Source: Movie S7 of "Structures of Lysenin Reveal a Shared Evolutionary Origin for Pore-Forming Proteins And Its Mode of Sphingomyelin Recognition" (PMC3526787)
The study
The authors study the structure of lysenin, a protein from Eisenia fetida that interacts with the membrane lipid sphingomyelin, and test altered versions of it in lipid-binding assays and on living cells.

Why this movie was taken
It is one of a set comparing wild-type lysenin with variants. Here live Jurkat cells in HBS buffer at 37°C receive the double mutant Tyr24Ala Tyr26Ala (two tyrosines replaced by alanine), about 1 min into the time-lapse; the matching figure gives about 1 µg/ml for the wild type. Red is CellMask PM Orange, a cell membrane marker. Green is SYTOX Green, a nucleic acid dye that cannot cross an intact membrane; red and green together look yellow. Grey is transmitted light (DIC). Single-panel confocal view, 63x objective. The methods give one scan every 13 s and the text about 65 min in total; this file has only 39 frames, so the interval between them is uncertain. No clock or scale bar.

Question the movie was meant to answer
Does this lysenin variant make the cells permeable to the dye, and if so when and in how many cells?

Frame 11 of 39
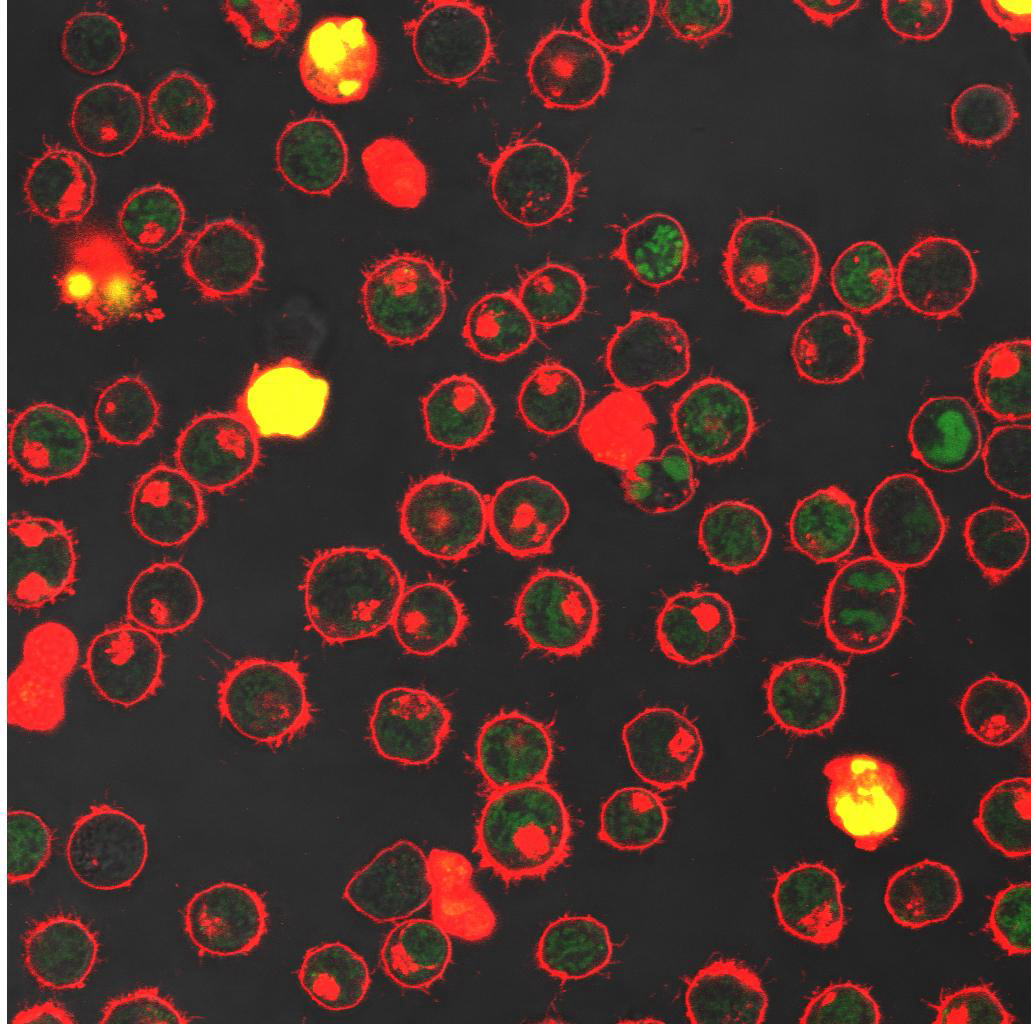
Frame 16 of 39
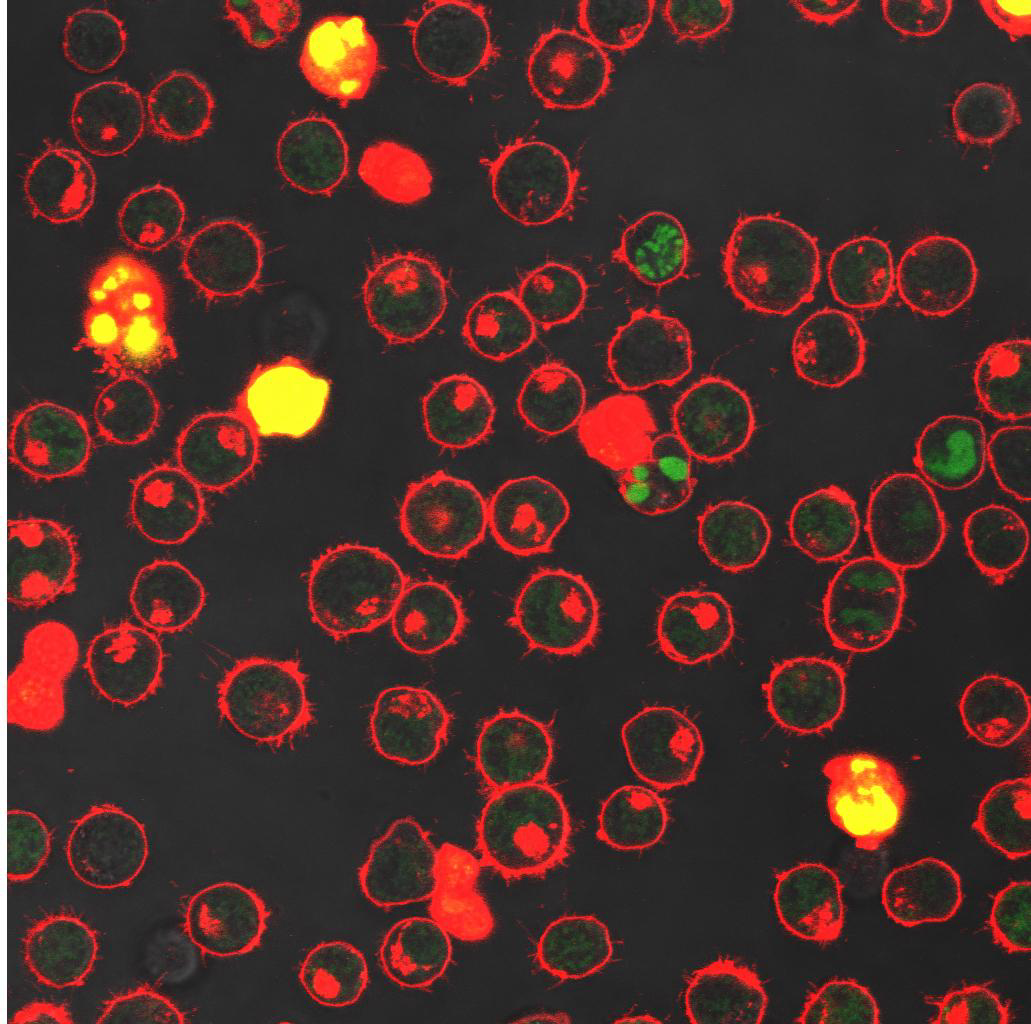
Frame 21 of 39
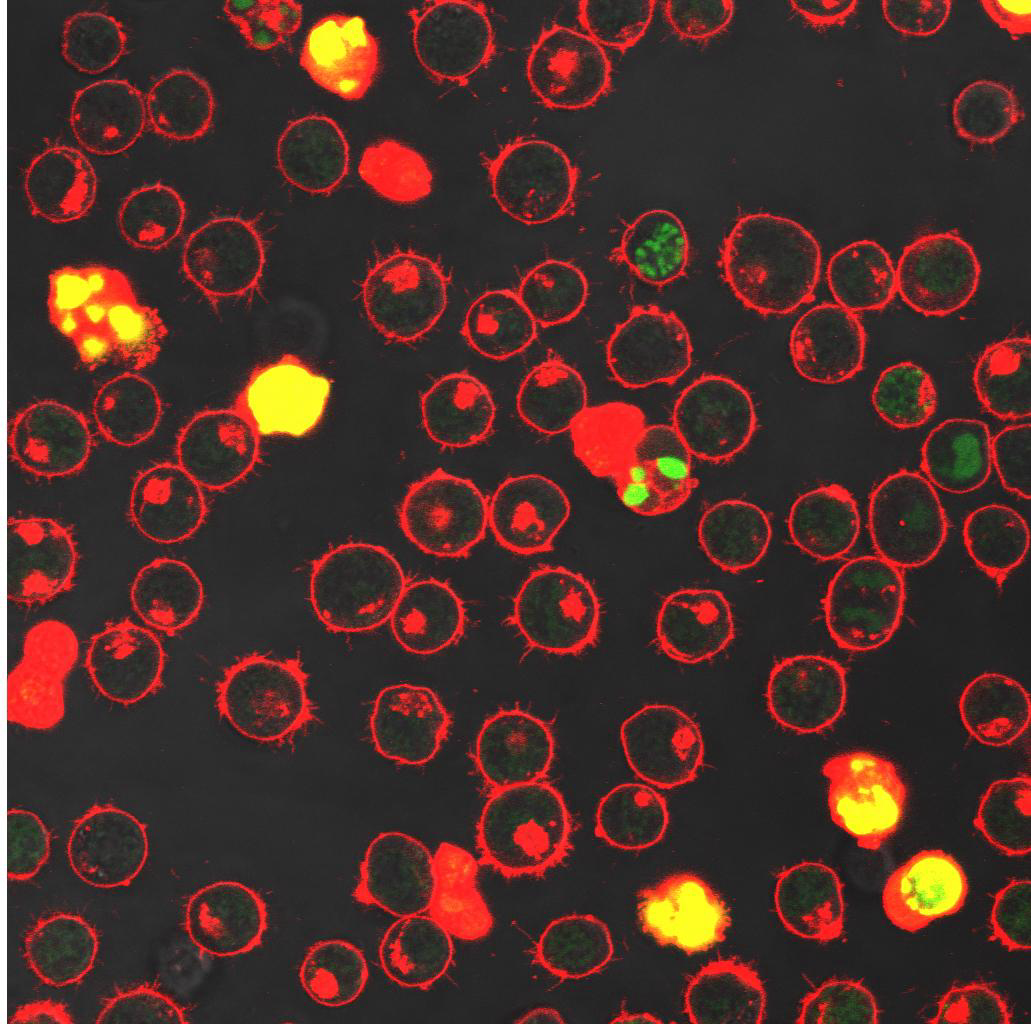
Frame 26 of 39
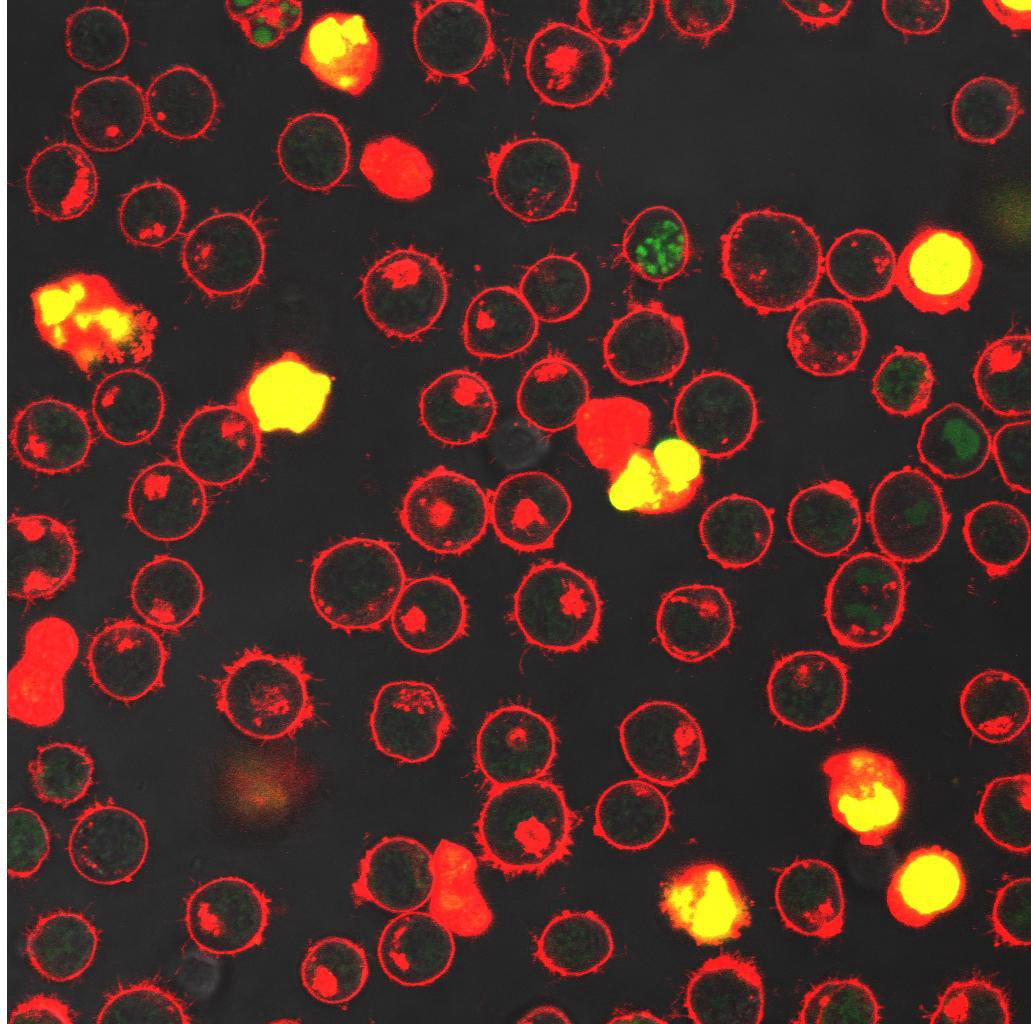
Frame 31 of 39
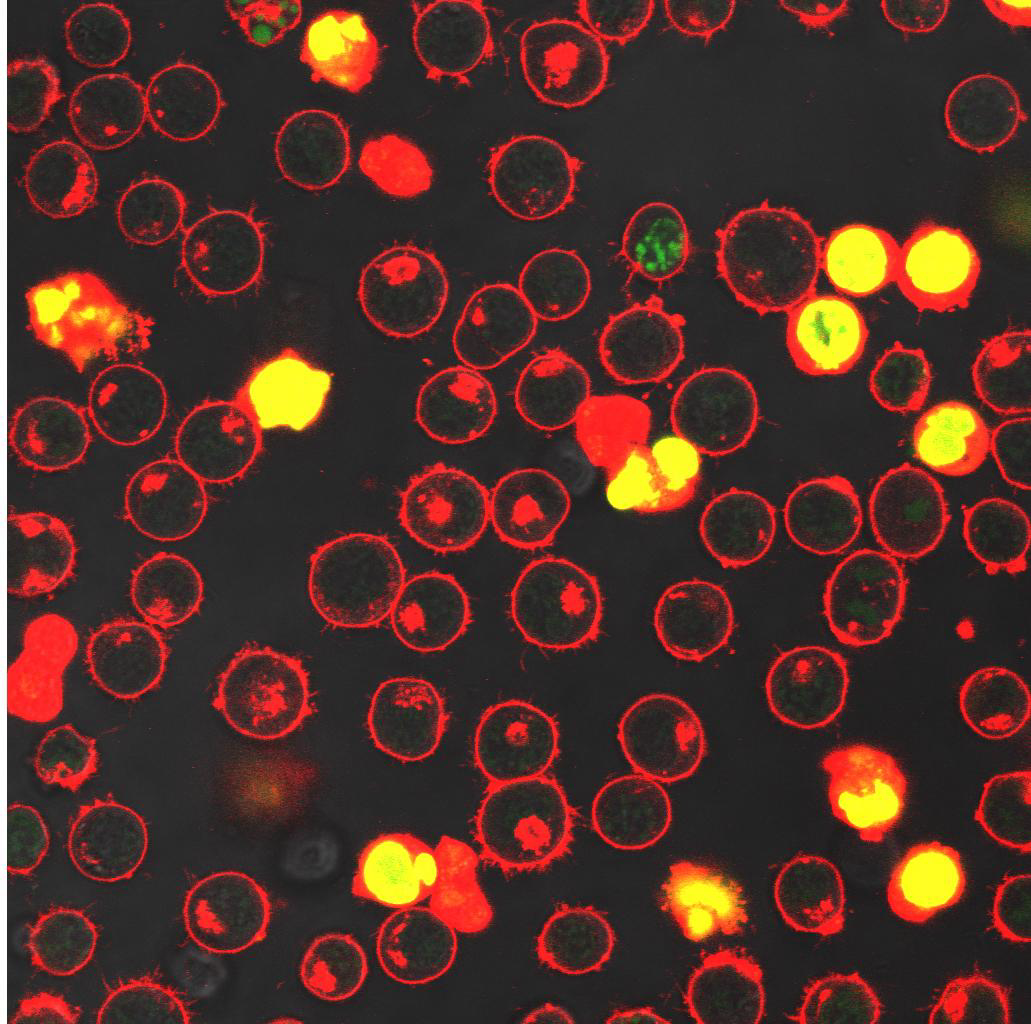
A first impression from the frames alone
Slow swelling and loss of microvilli precede dye entry. Seen: radii are steady to about frame 16, then dye-excluding cells widen (earlier notes: median about 9% by frames 36-39) while microvilli become sparse. Angular outlines in the close-up become round. Corpses in the plane do not widen. Inference: ions probably enter through small or few lesions before SYTOX does, as expected if the mutant retains weak pore activity. This would make the dye readout a late measure of activity. Spreading on glass, bleaching-related light damage or buffer effects remain possible.

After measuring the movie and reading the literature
Cells swell before dye enters, under weakened toxin
In this movie 30 of 38 human T-line cells that still kept the dye out at the end, after receiving a weakened earthworm toxin, had grown wider (median about 10% in radius), so swelling came first; whether the toxin alone causes it here is untested.

No untreated movie, z-stack or ion measurement exists, so the cause of swelling in this movie is untested. The swelling itself is clear. I traced 53 Jurkat cells and counted only those whose green stayed at baseline. Cells more than 3% wider than at the start number 2 of 53 at frame 2, 10 of 49 at frame 15, 25 of 47 at frame 25 and 30 of 38 at frame 39, when 3 had narrowed. Median radius is flat to frame 15 and reaches 1.11 at the end. Both edges of the rim move outward, and every part of the field takes part. Five of six dead bodies do not widen; one widens by about 10% before merging with a neighbour. Cells round up. Spikes thin out in S7, partly in the first frames, and my counter does not find spike loss in the sister movies.

The sister movies point to the toxin. At frame 3, dye-free cells wider than 3% number 33 of 33 with E128A, 26 of 28 with K21A and 23 of 40 with Q117A, against 4 of 37, 0 of 33 and 0 of 48 one frame earlier. Among cells that stained, 25 of 25, 31 of 31, 29 of 30 and, for the double mutant, 7 of 9 had swollen before green rose, with median leads of 1 (K21A), 3 (E128A), 5 (Q117A) and 17 frames. Wild type does not show the sequence: 4 of 30 swelled first, most narrowed at frame 2, and dye and widening come together at frame 3. Stated light and buffer are common to all movies, so neither alone explains the different start times, though slow run-down in glucose-free saline or accumulated light could add to S7.

My reading is osmotic swelling through few, small or brief lesions before dye is detectable. Against a simple causal chain, more swollen cells stain sooner only in S7 (n=9, p=0.023), not in S4–S6. There is one movie per protein.

The paper's text gives SYTOX timing only; Figure 4 shows large dye-free Q117A cells without comment, and no supplementary figure shows cells. Swelling before rupture is known for small lesions made by electric pulses (PMC3720895), and the reverse order for gasdermin (PMC5682879). What remains new is the variant-dependent lead with lysenin. Dye alone may understate what this mutant does to cells; untreated imaging and an osmoprotectant test would decide.

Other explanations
1) Energy run-down in glucose-free HBS: cannot be excluded for the slow S7 swelling (20–25%); does not explain swelling at frame 3 in S4–S6. Test needed: untreated cells; cannot be run. 2) Accumulated light: same stated scan settings, yet S7 is flat to f15 where S4–S6 swell at f3, so not the common cause; may contribute late in S7 (15–20%). 3) Dilution on adding toxin: same buffer, S7 flat after addition; 3%. 4) Focus shift: wild type narrows 5% at f2 and one S7 dead body widens about 10%, so focus or settling does alter radius. Against it as the main cause in S7: 5 of 6 bodies do not widen, all field parts and both size classes widen, rim width is steady, 3 of 38 narrow; 10%. 5) Flattening at constant volume: no z-stack; cells get rounder and single mutants widen 15–23% in a few frames; 10%. 6) Tracing artefact from spike loss: both edges move outward; 3%. 7) Dye inside but too dim to see: a little entry cannot be excluded, so 'dye-free' means below detection.

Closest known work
Nearest opened: PMC3720895 (passages): small membrane lesions from nanosecond pulses in U937 cells cause colloid-osmotic water uptake, swelling and later rupture; sucrose blocks it. Same logic; differs in cause and cell, and has the sucrose test missing here. What is left as new: swelling before dye in cells given lysenin variants, with a lead that differs between variants. PMC5682879 (passages): in pyroptosis Sytox Blue enters first and swelling follows, the reverse order. PMC7290483 (passages): lysenin lets propidium into Jurkat cells; no pre-dye swelling in the passages read. PMC7914786 (passages): lysenin and propidium cytometry; no cell volume. PMC6024578 (abstract returned): pore-forming toxins kill by colloid-osmotic lysis. PMC4726729 (opening only): delta-toxin causes swelling. No report on lysenin variants found; the search covers openly licensed abstracts only.

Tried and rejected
First tracking run timed out, then sped up. A high green threshold overstated the lead and made 18 of 30 wild-type cells look swollen first; a sensitive onset leaves 4 of 30. Automated spike loss outside S7: not found. Swelling as a predictor of staining outside S7: not found. Starting size as predictor: none in S7, weak in K21A (0.63, p=0.029). In S7, smaller cells swelled more by proportion (rho -0.42), not pursued. Q117A values after about frame 14 rest on fewer than 10 cells and are not used.

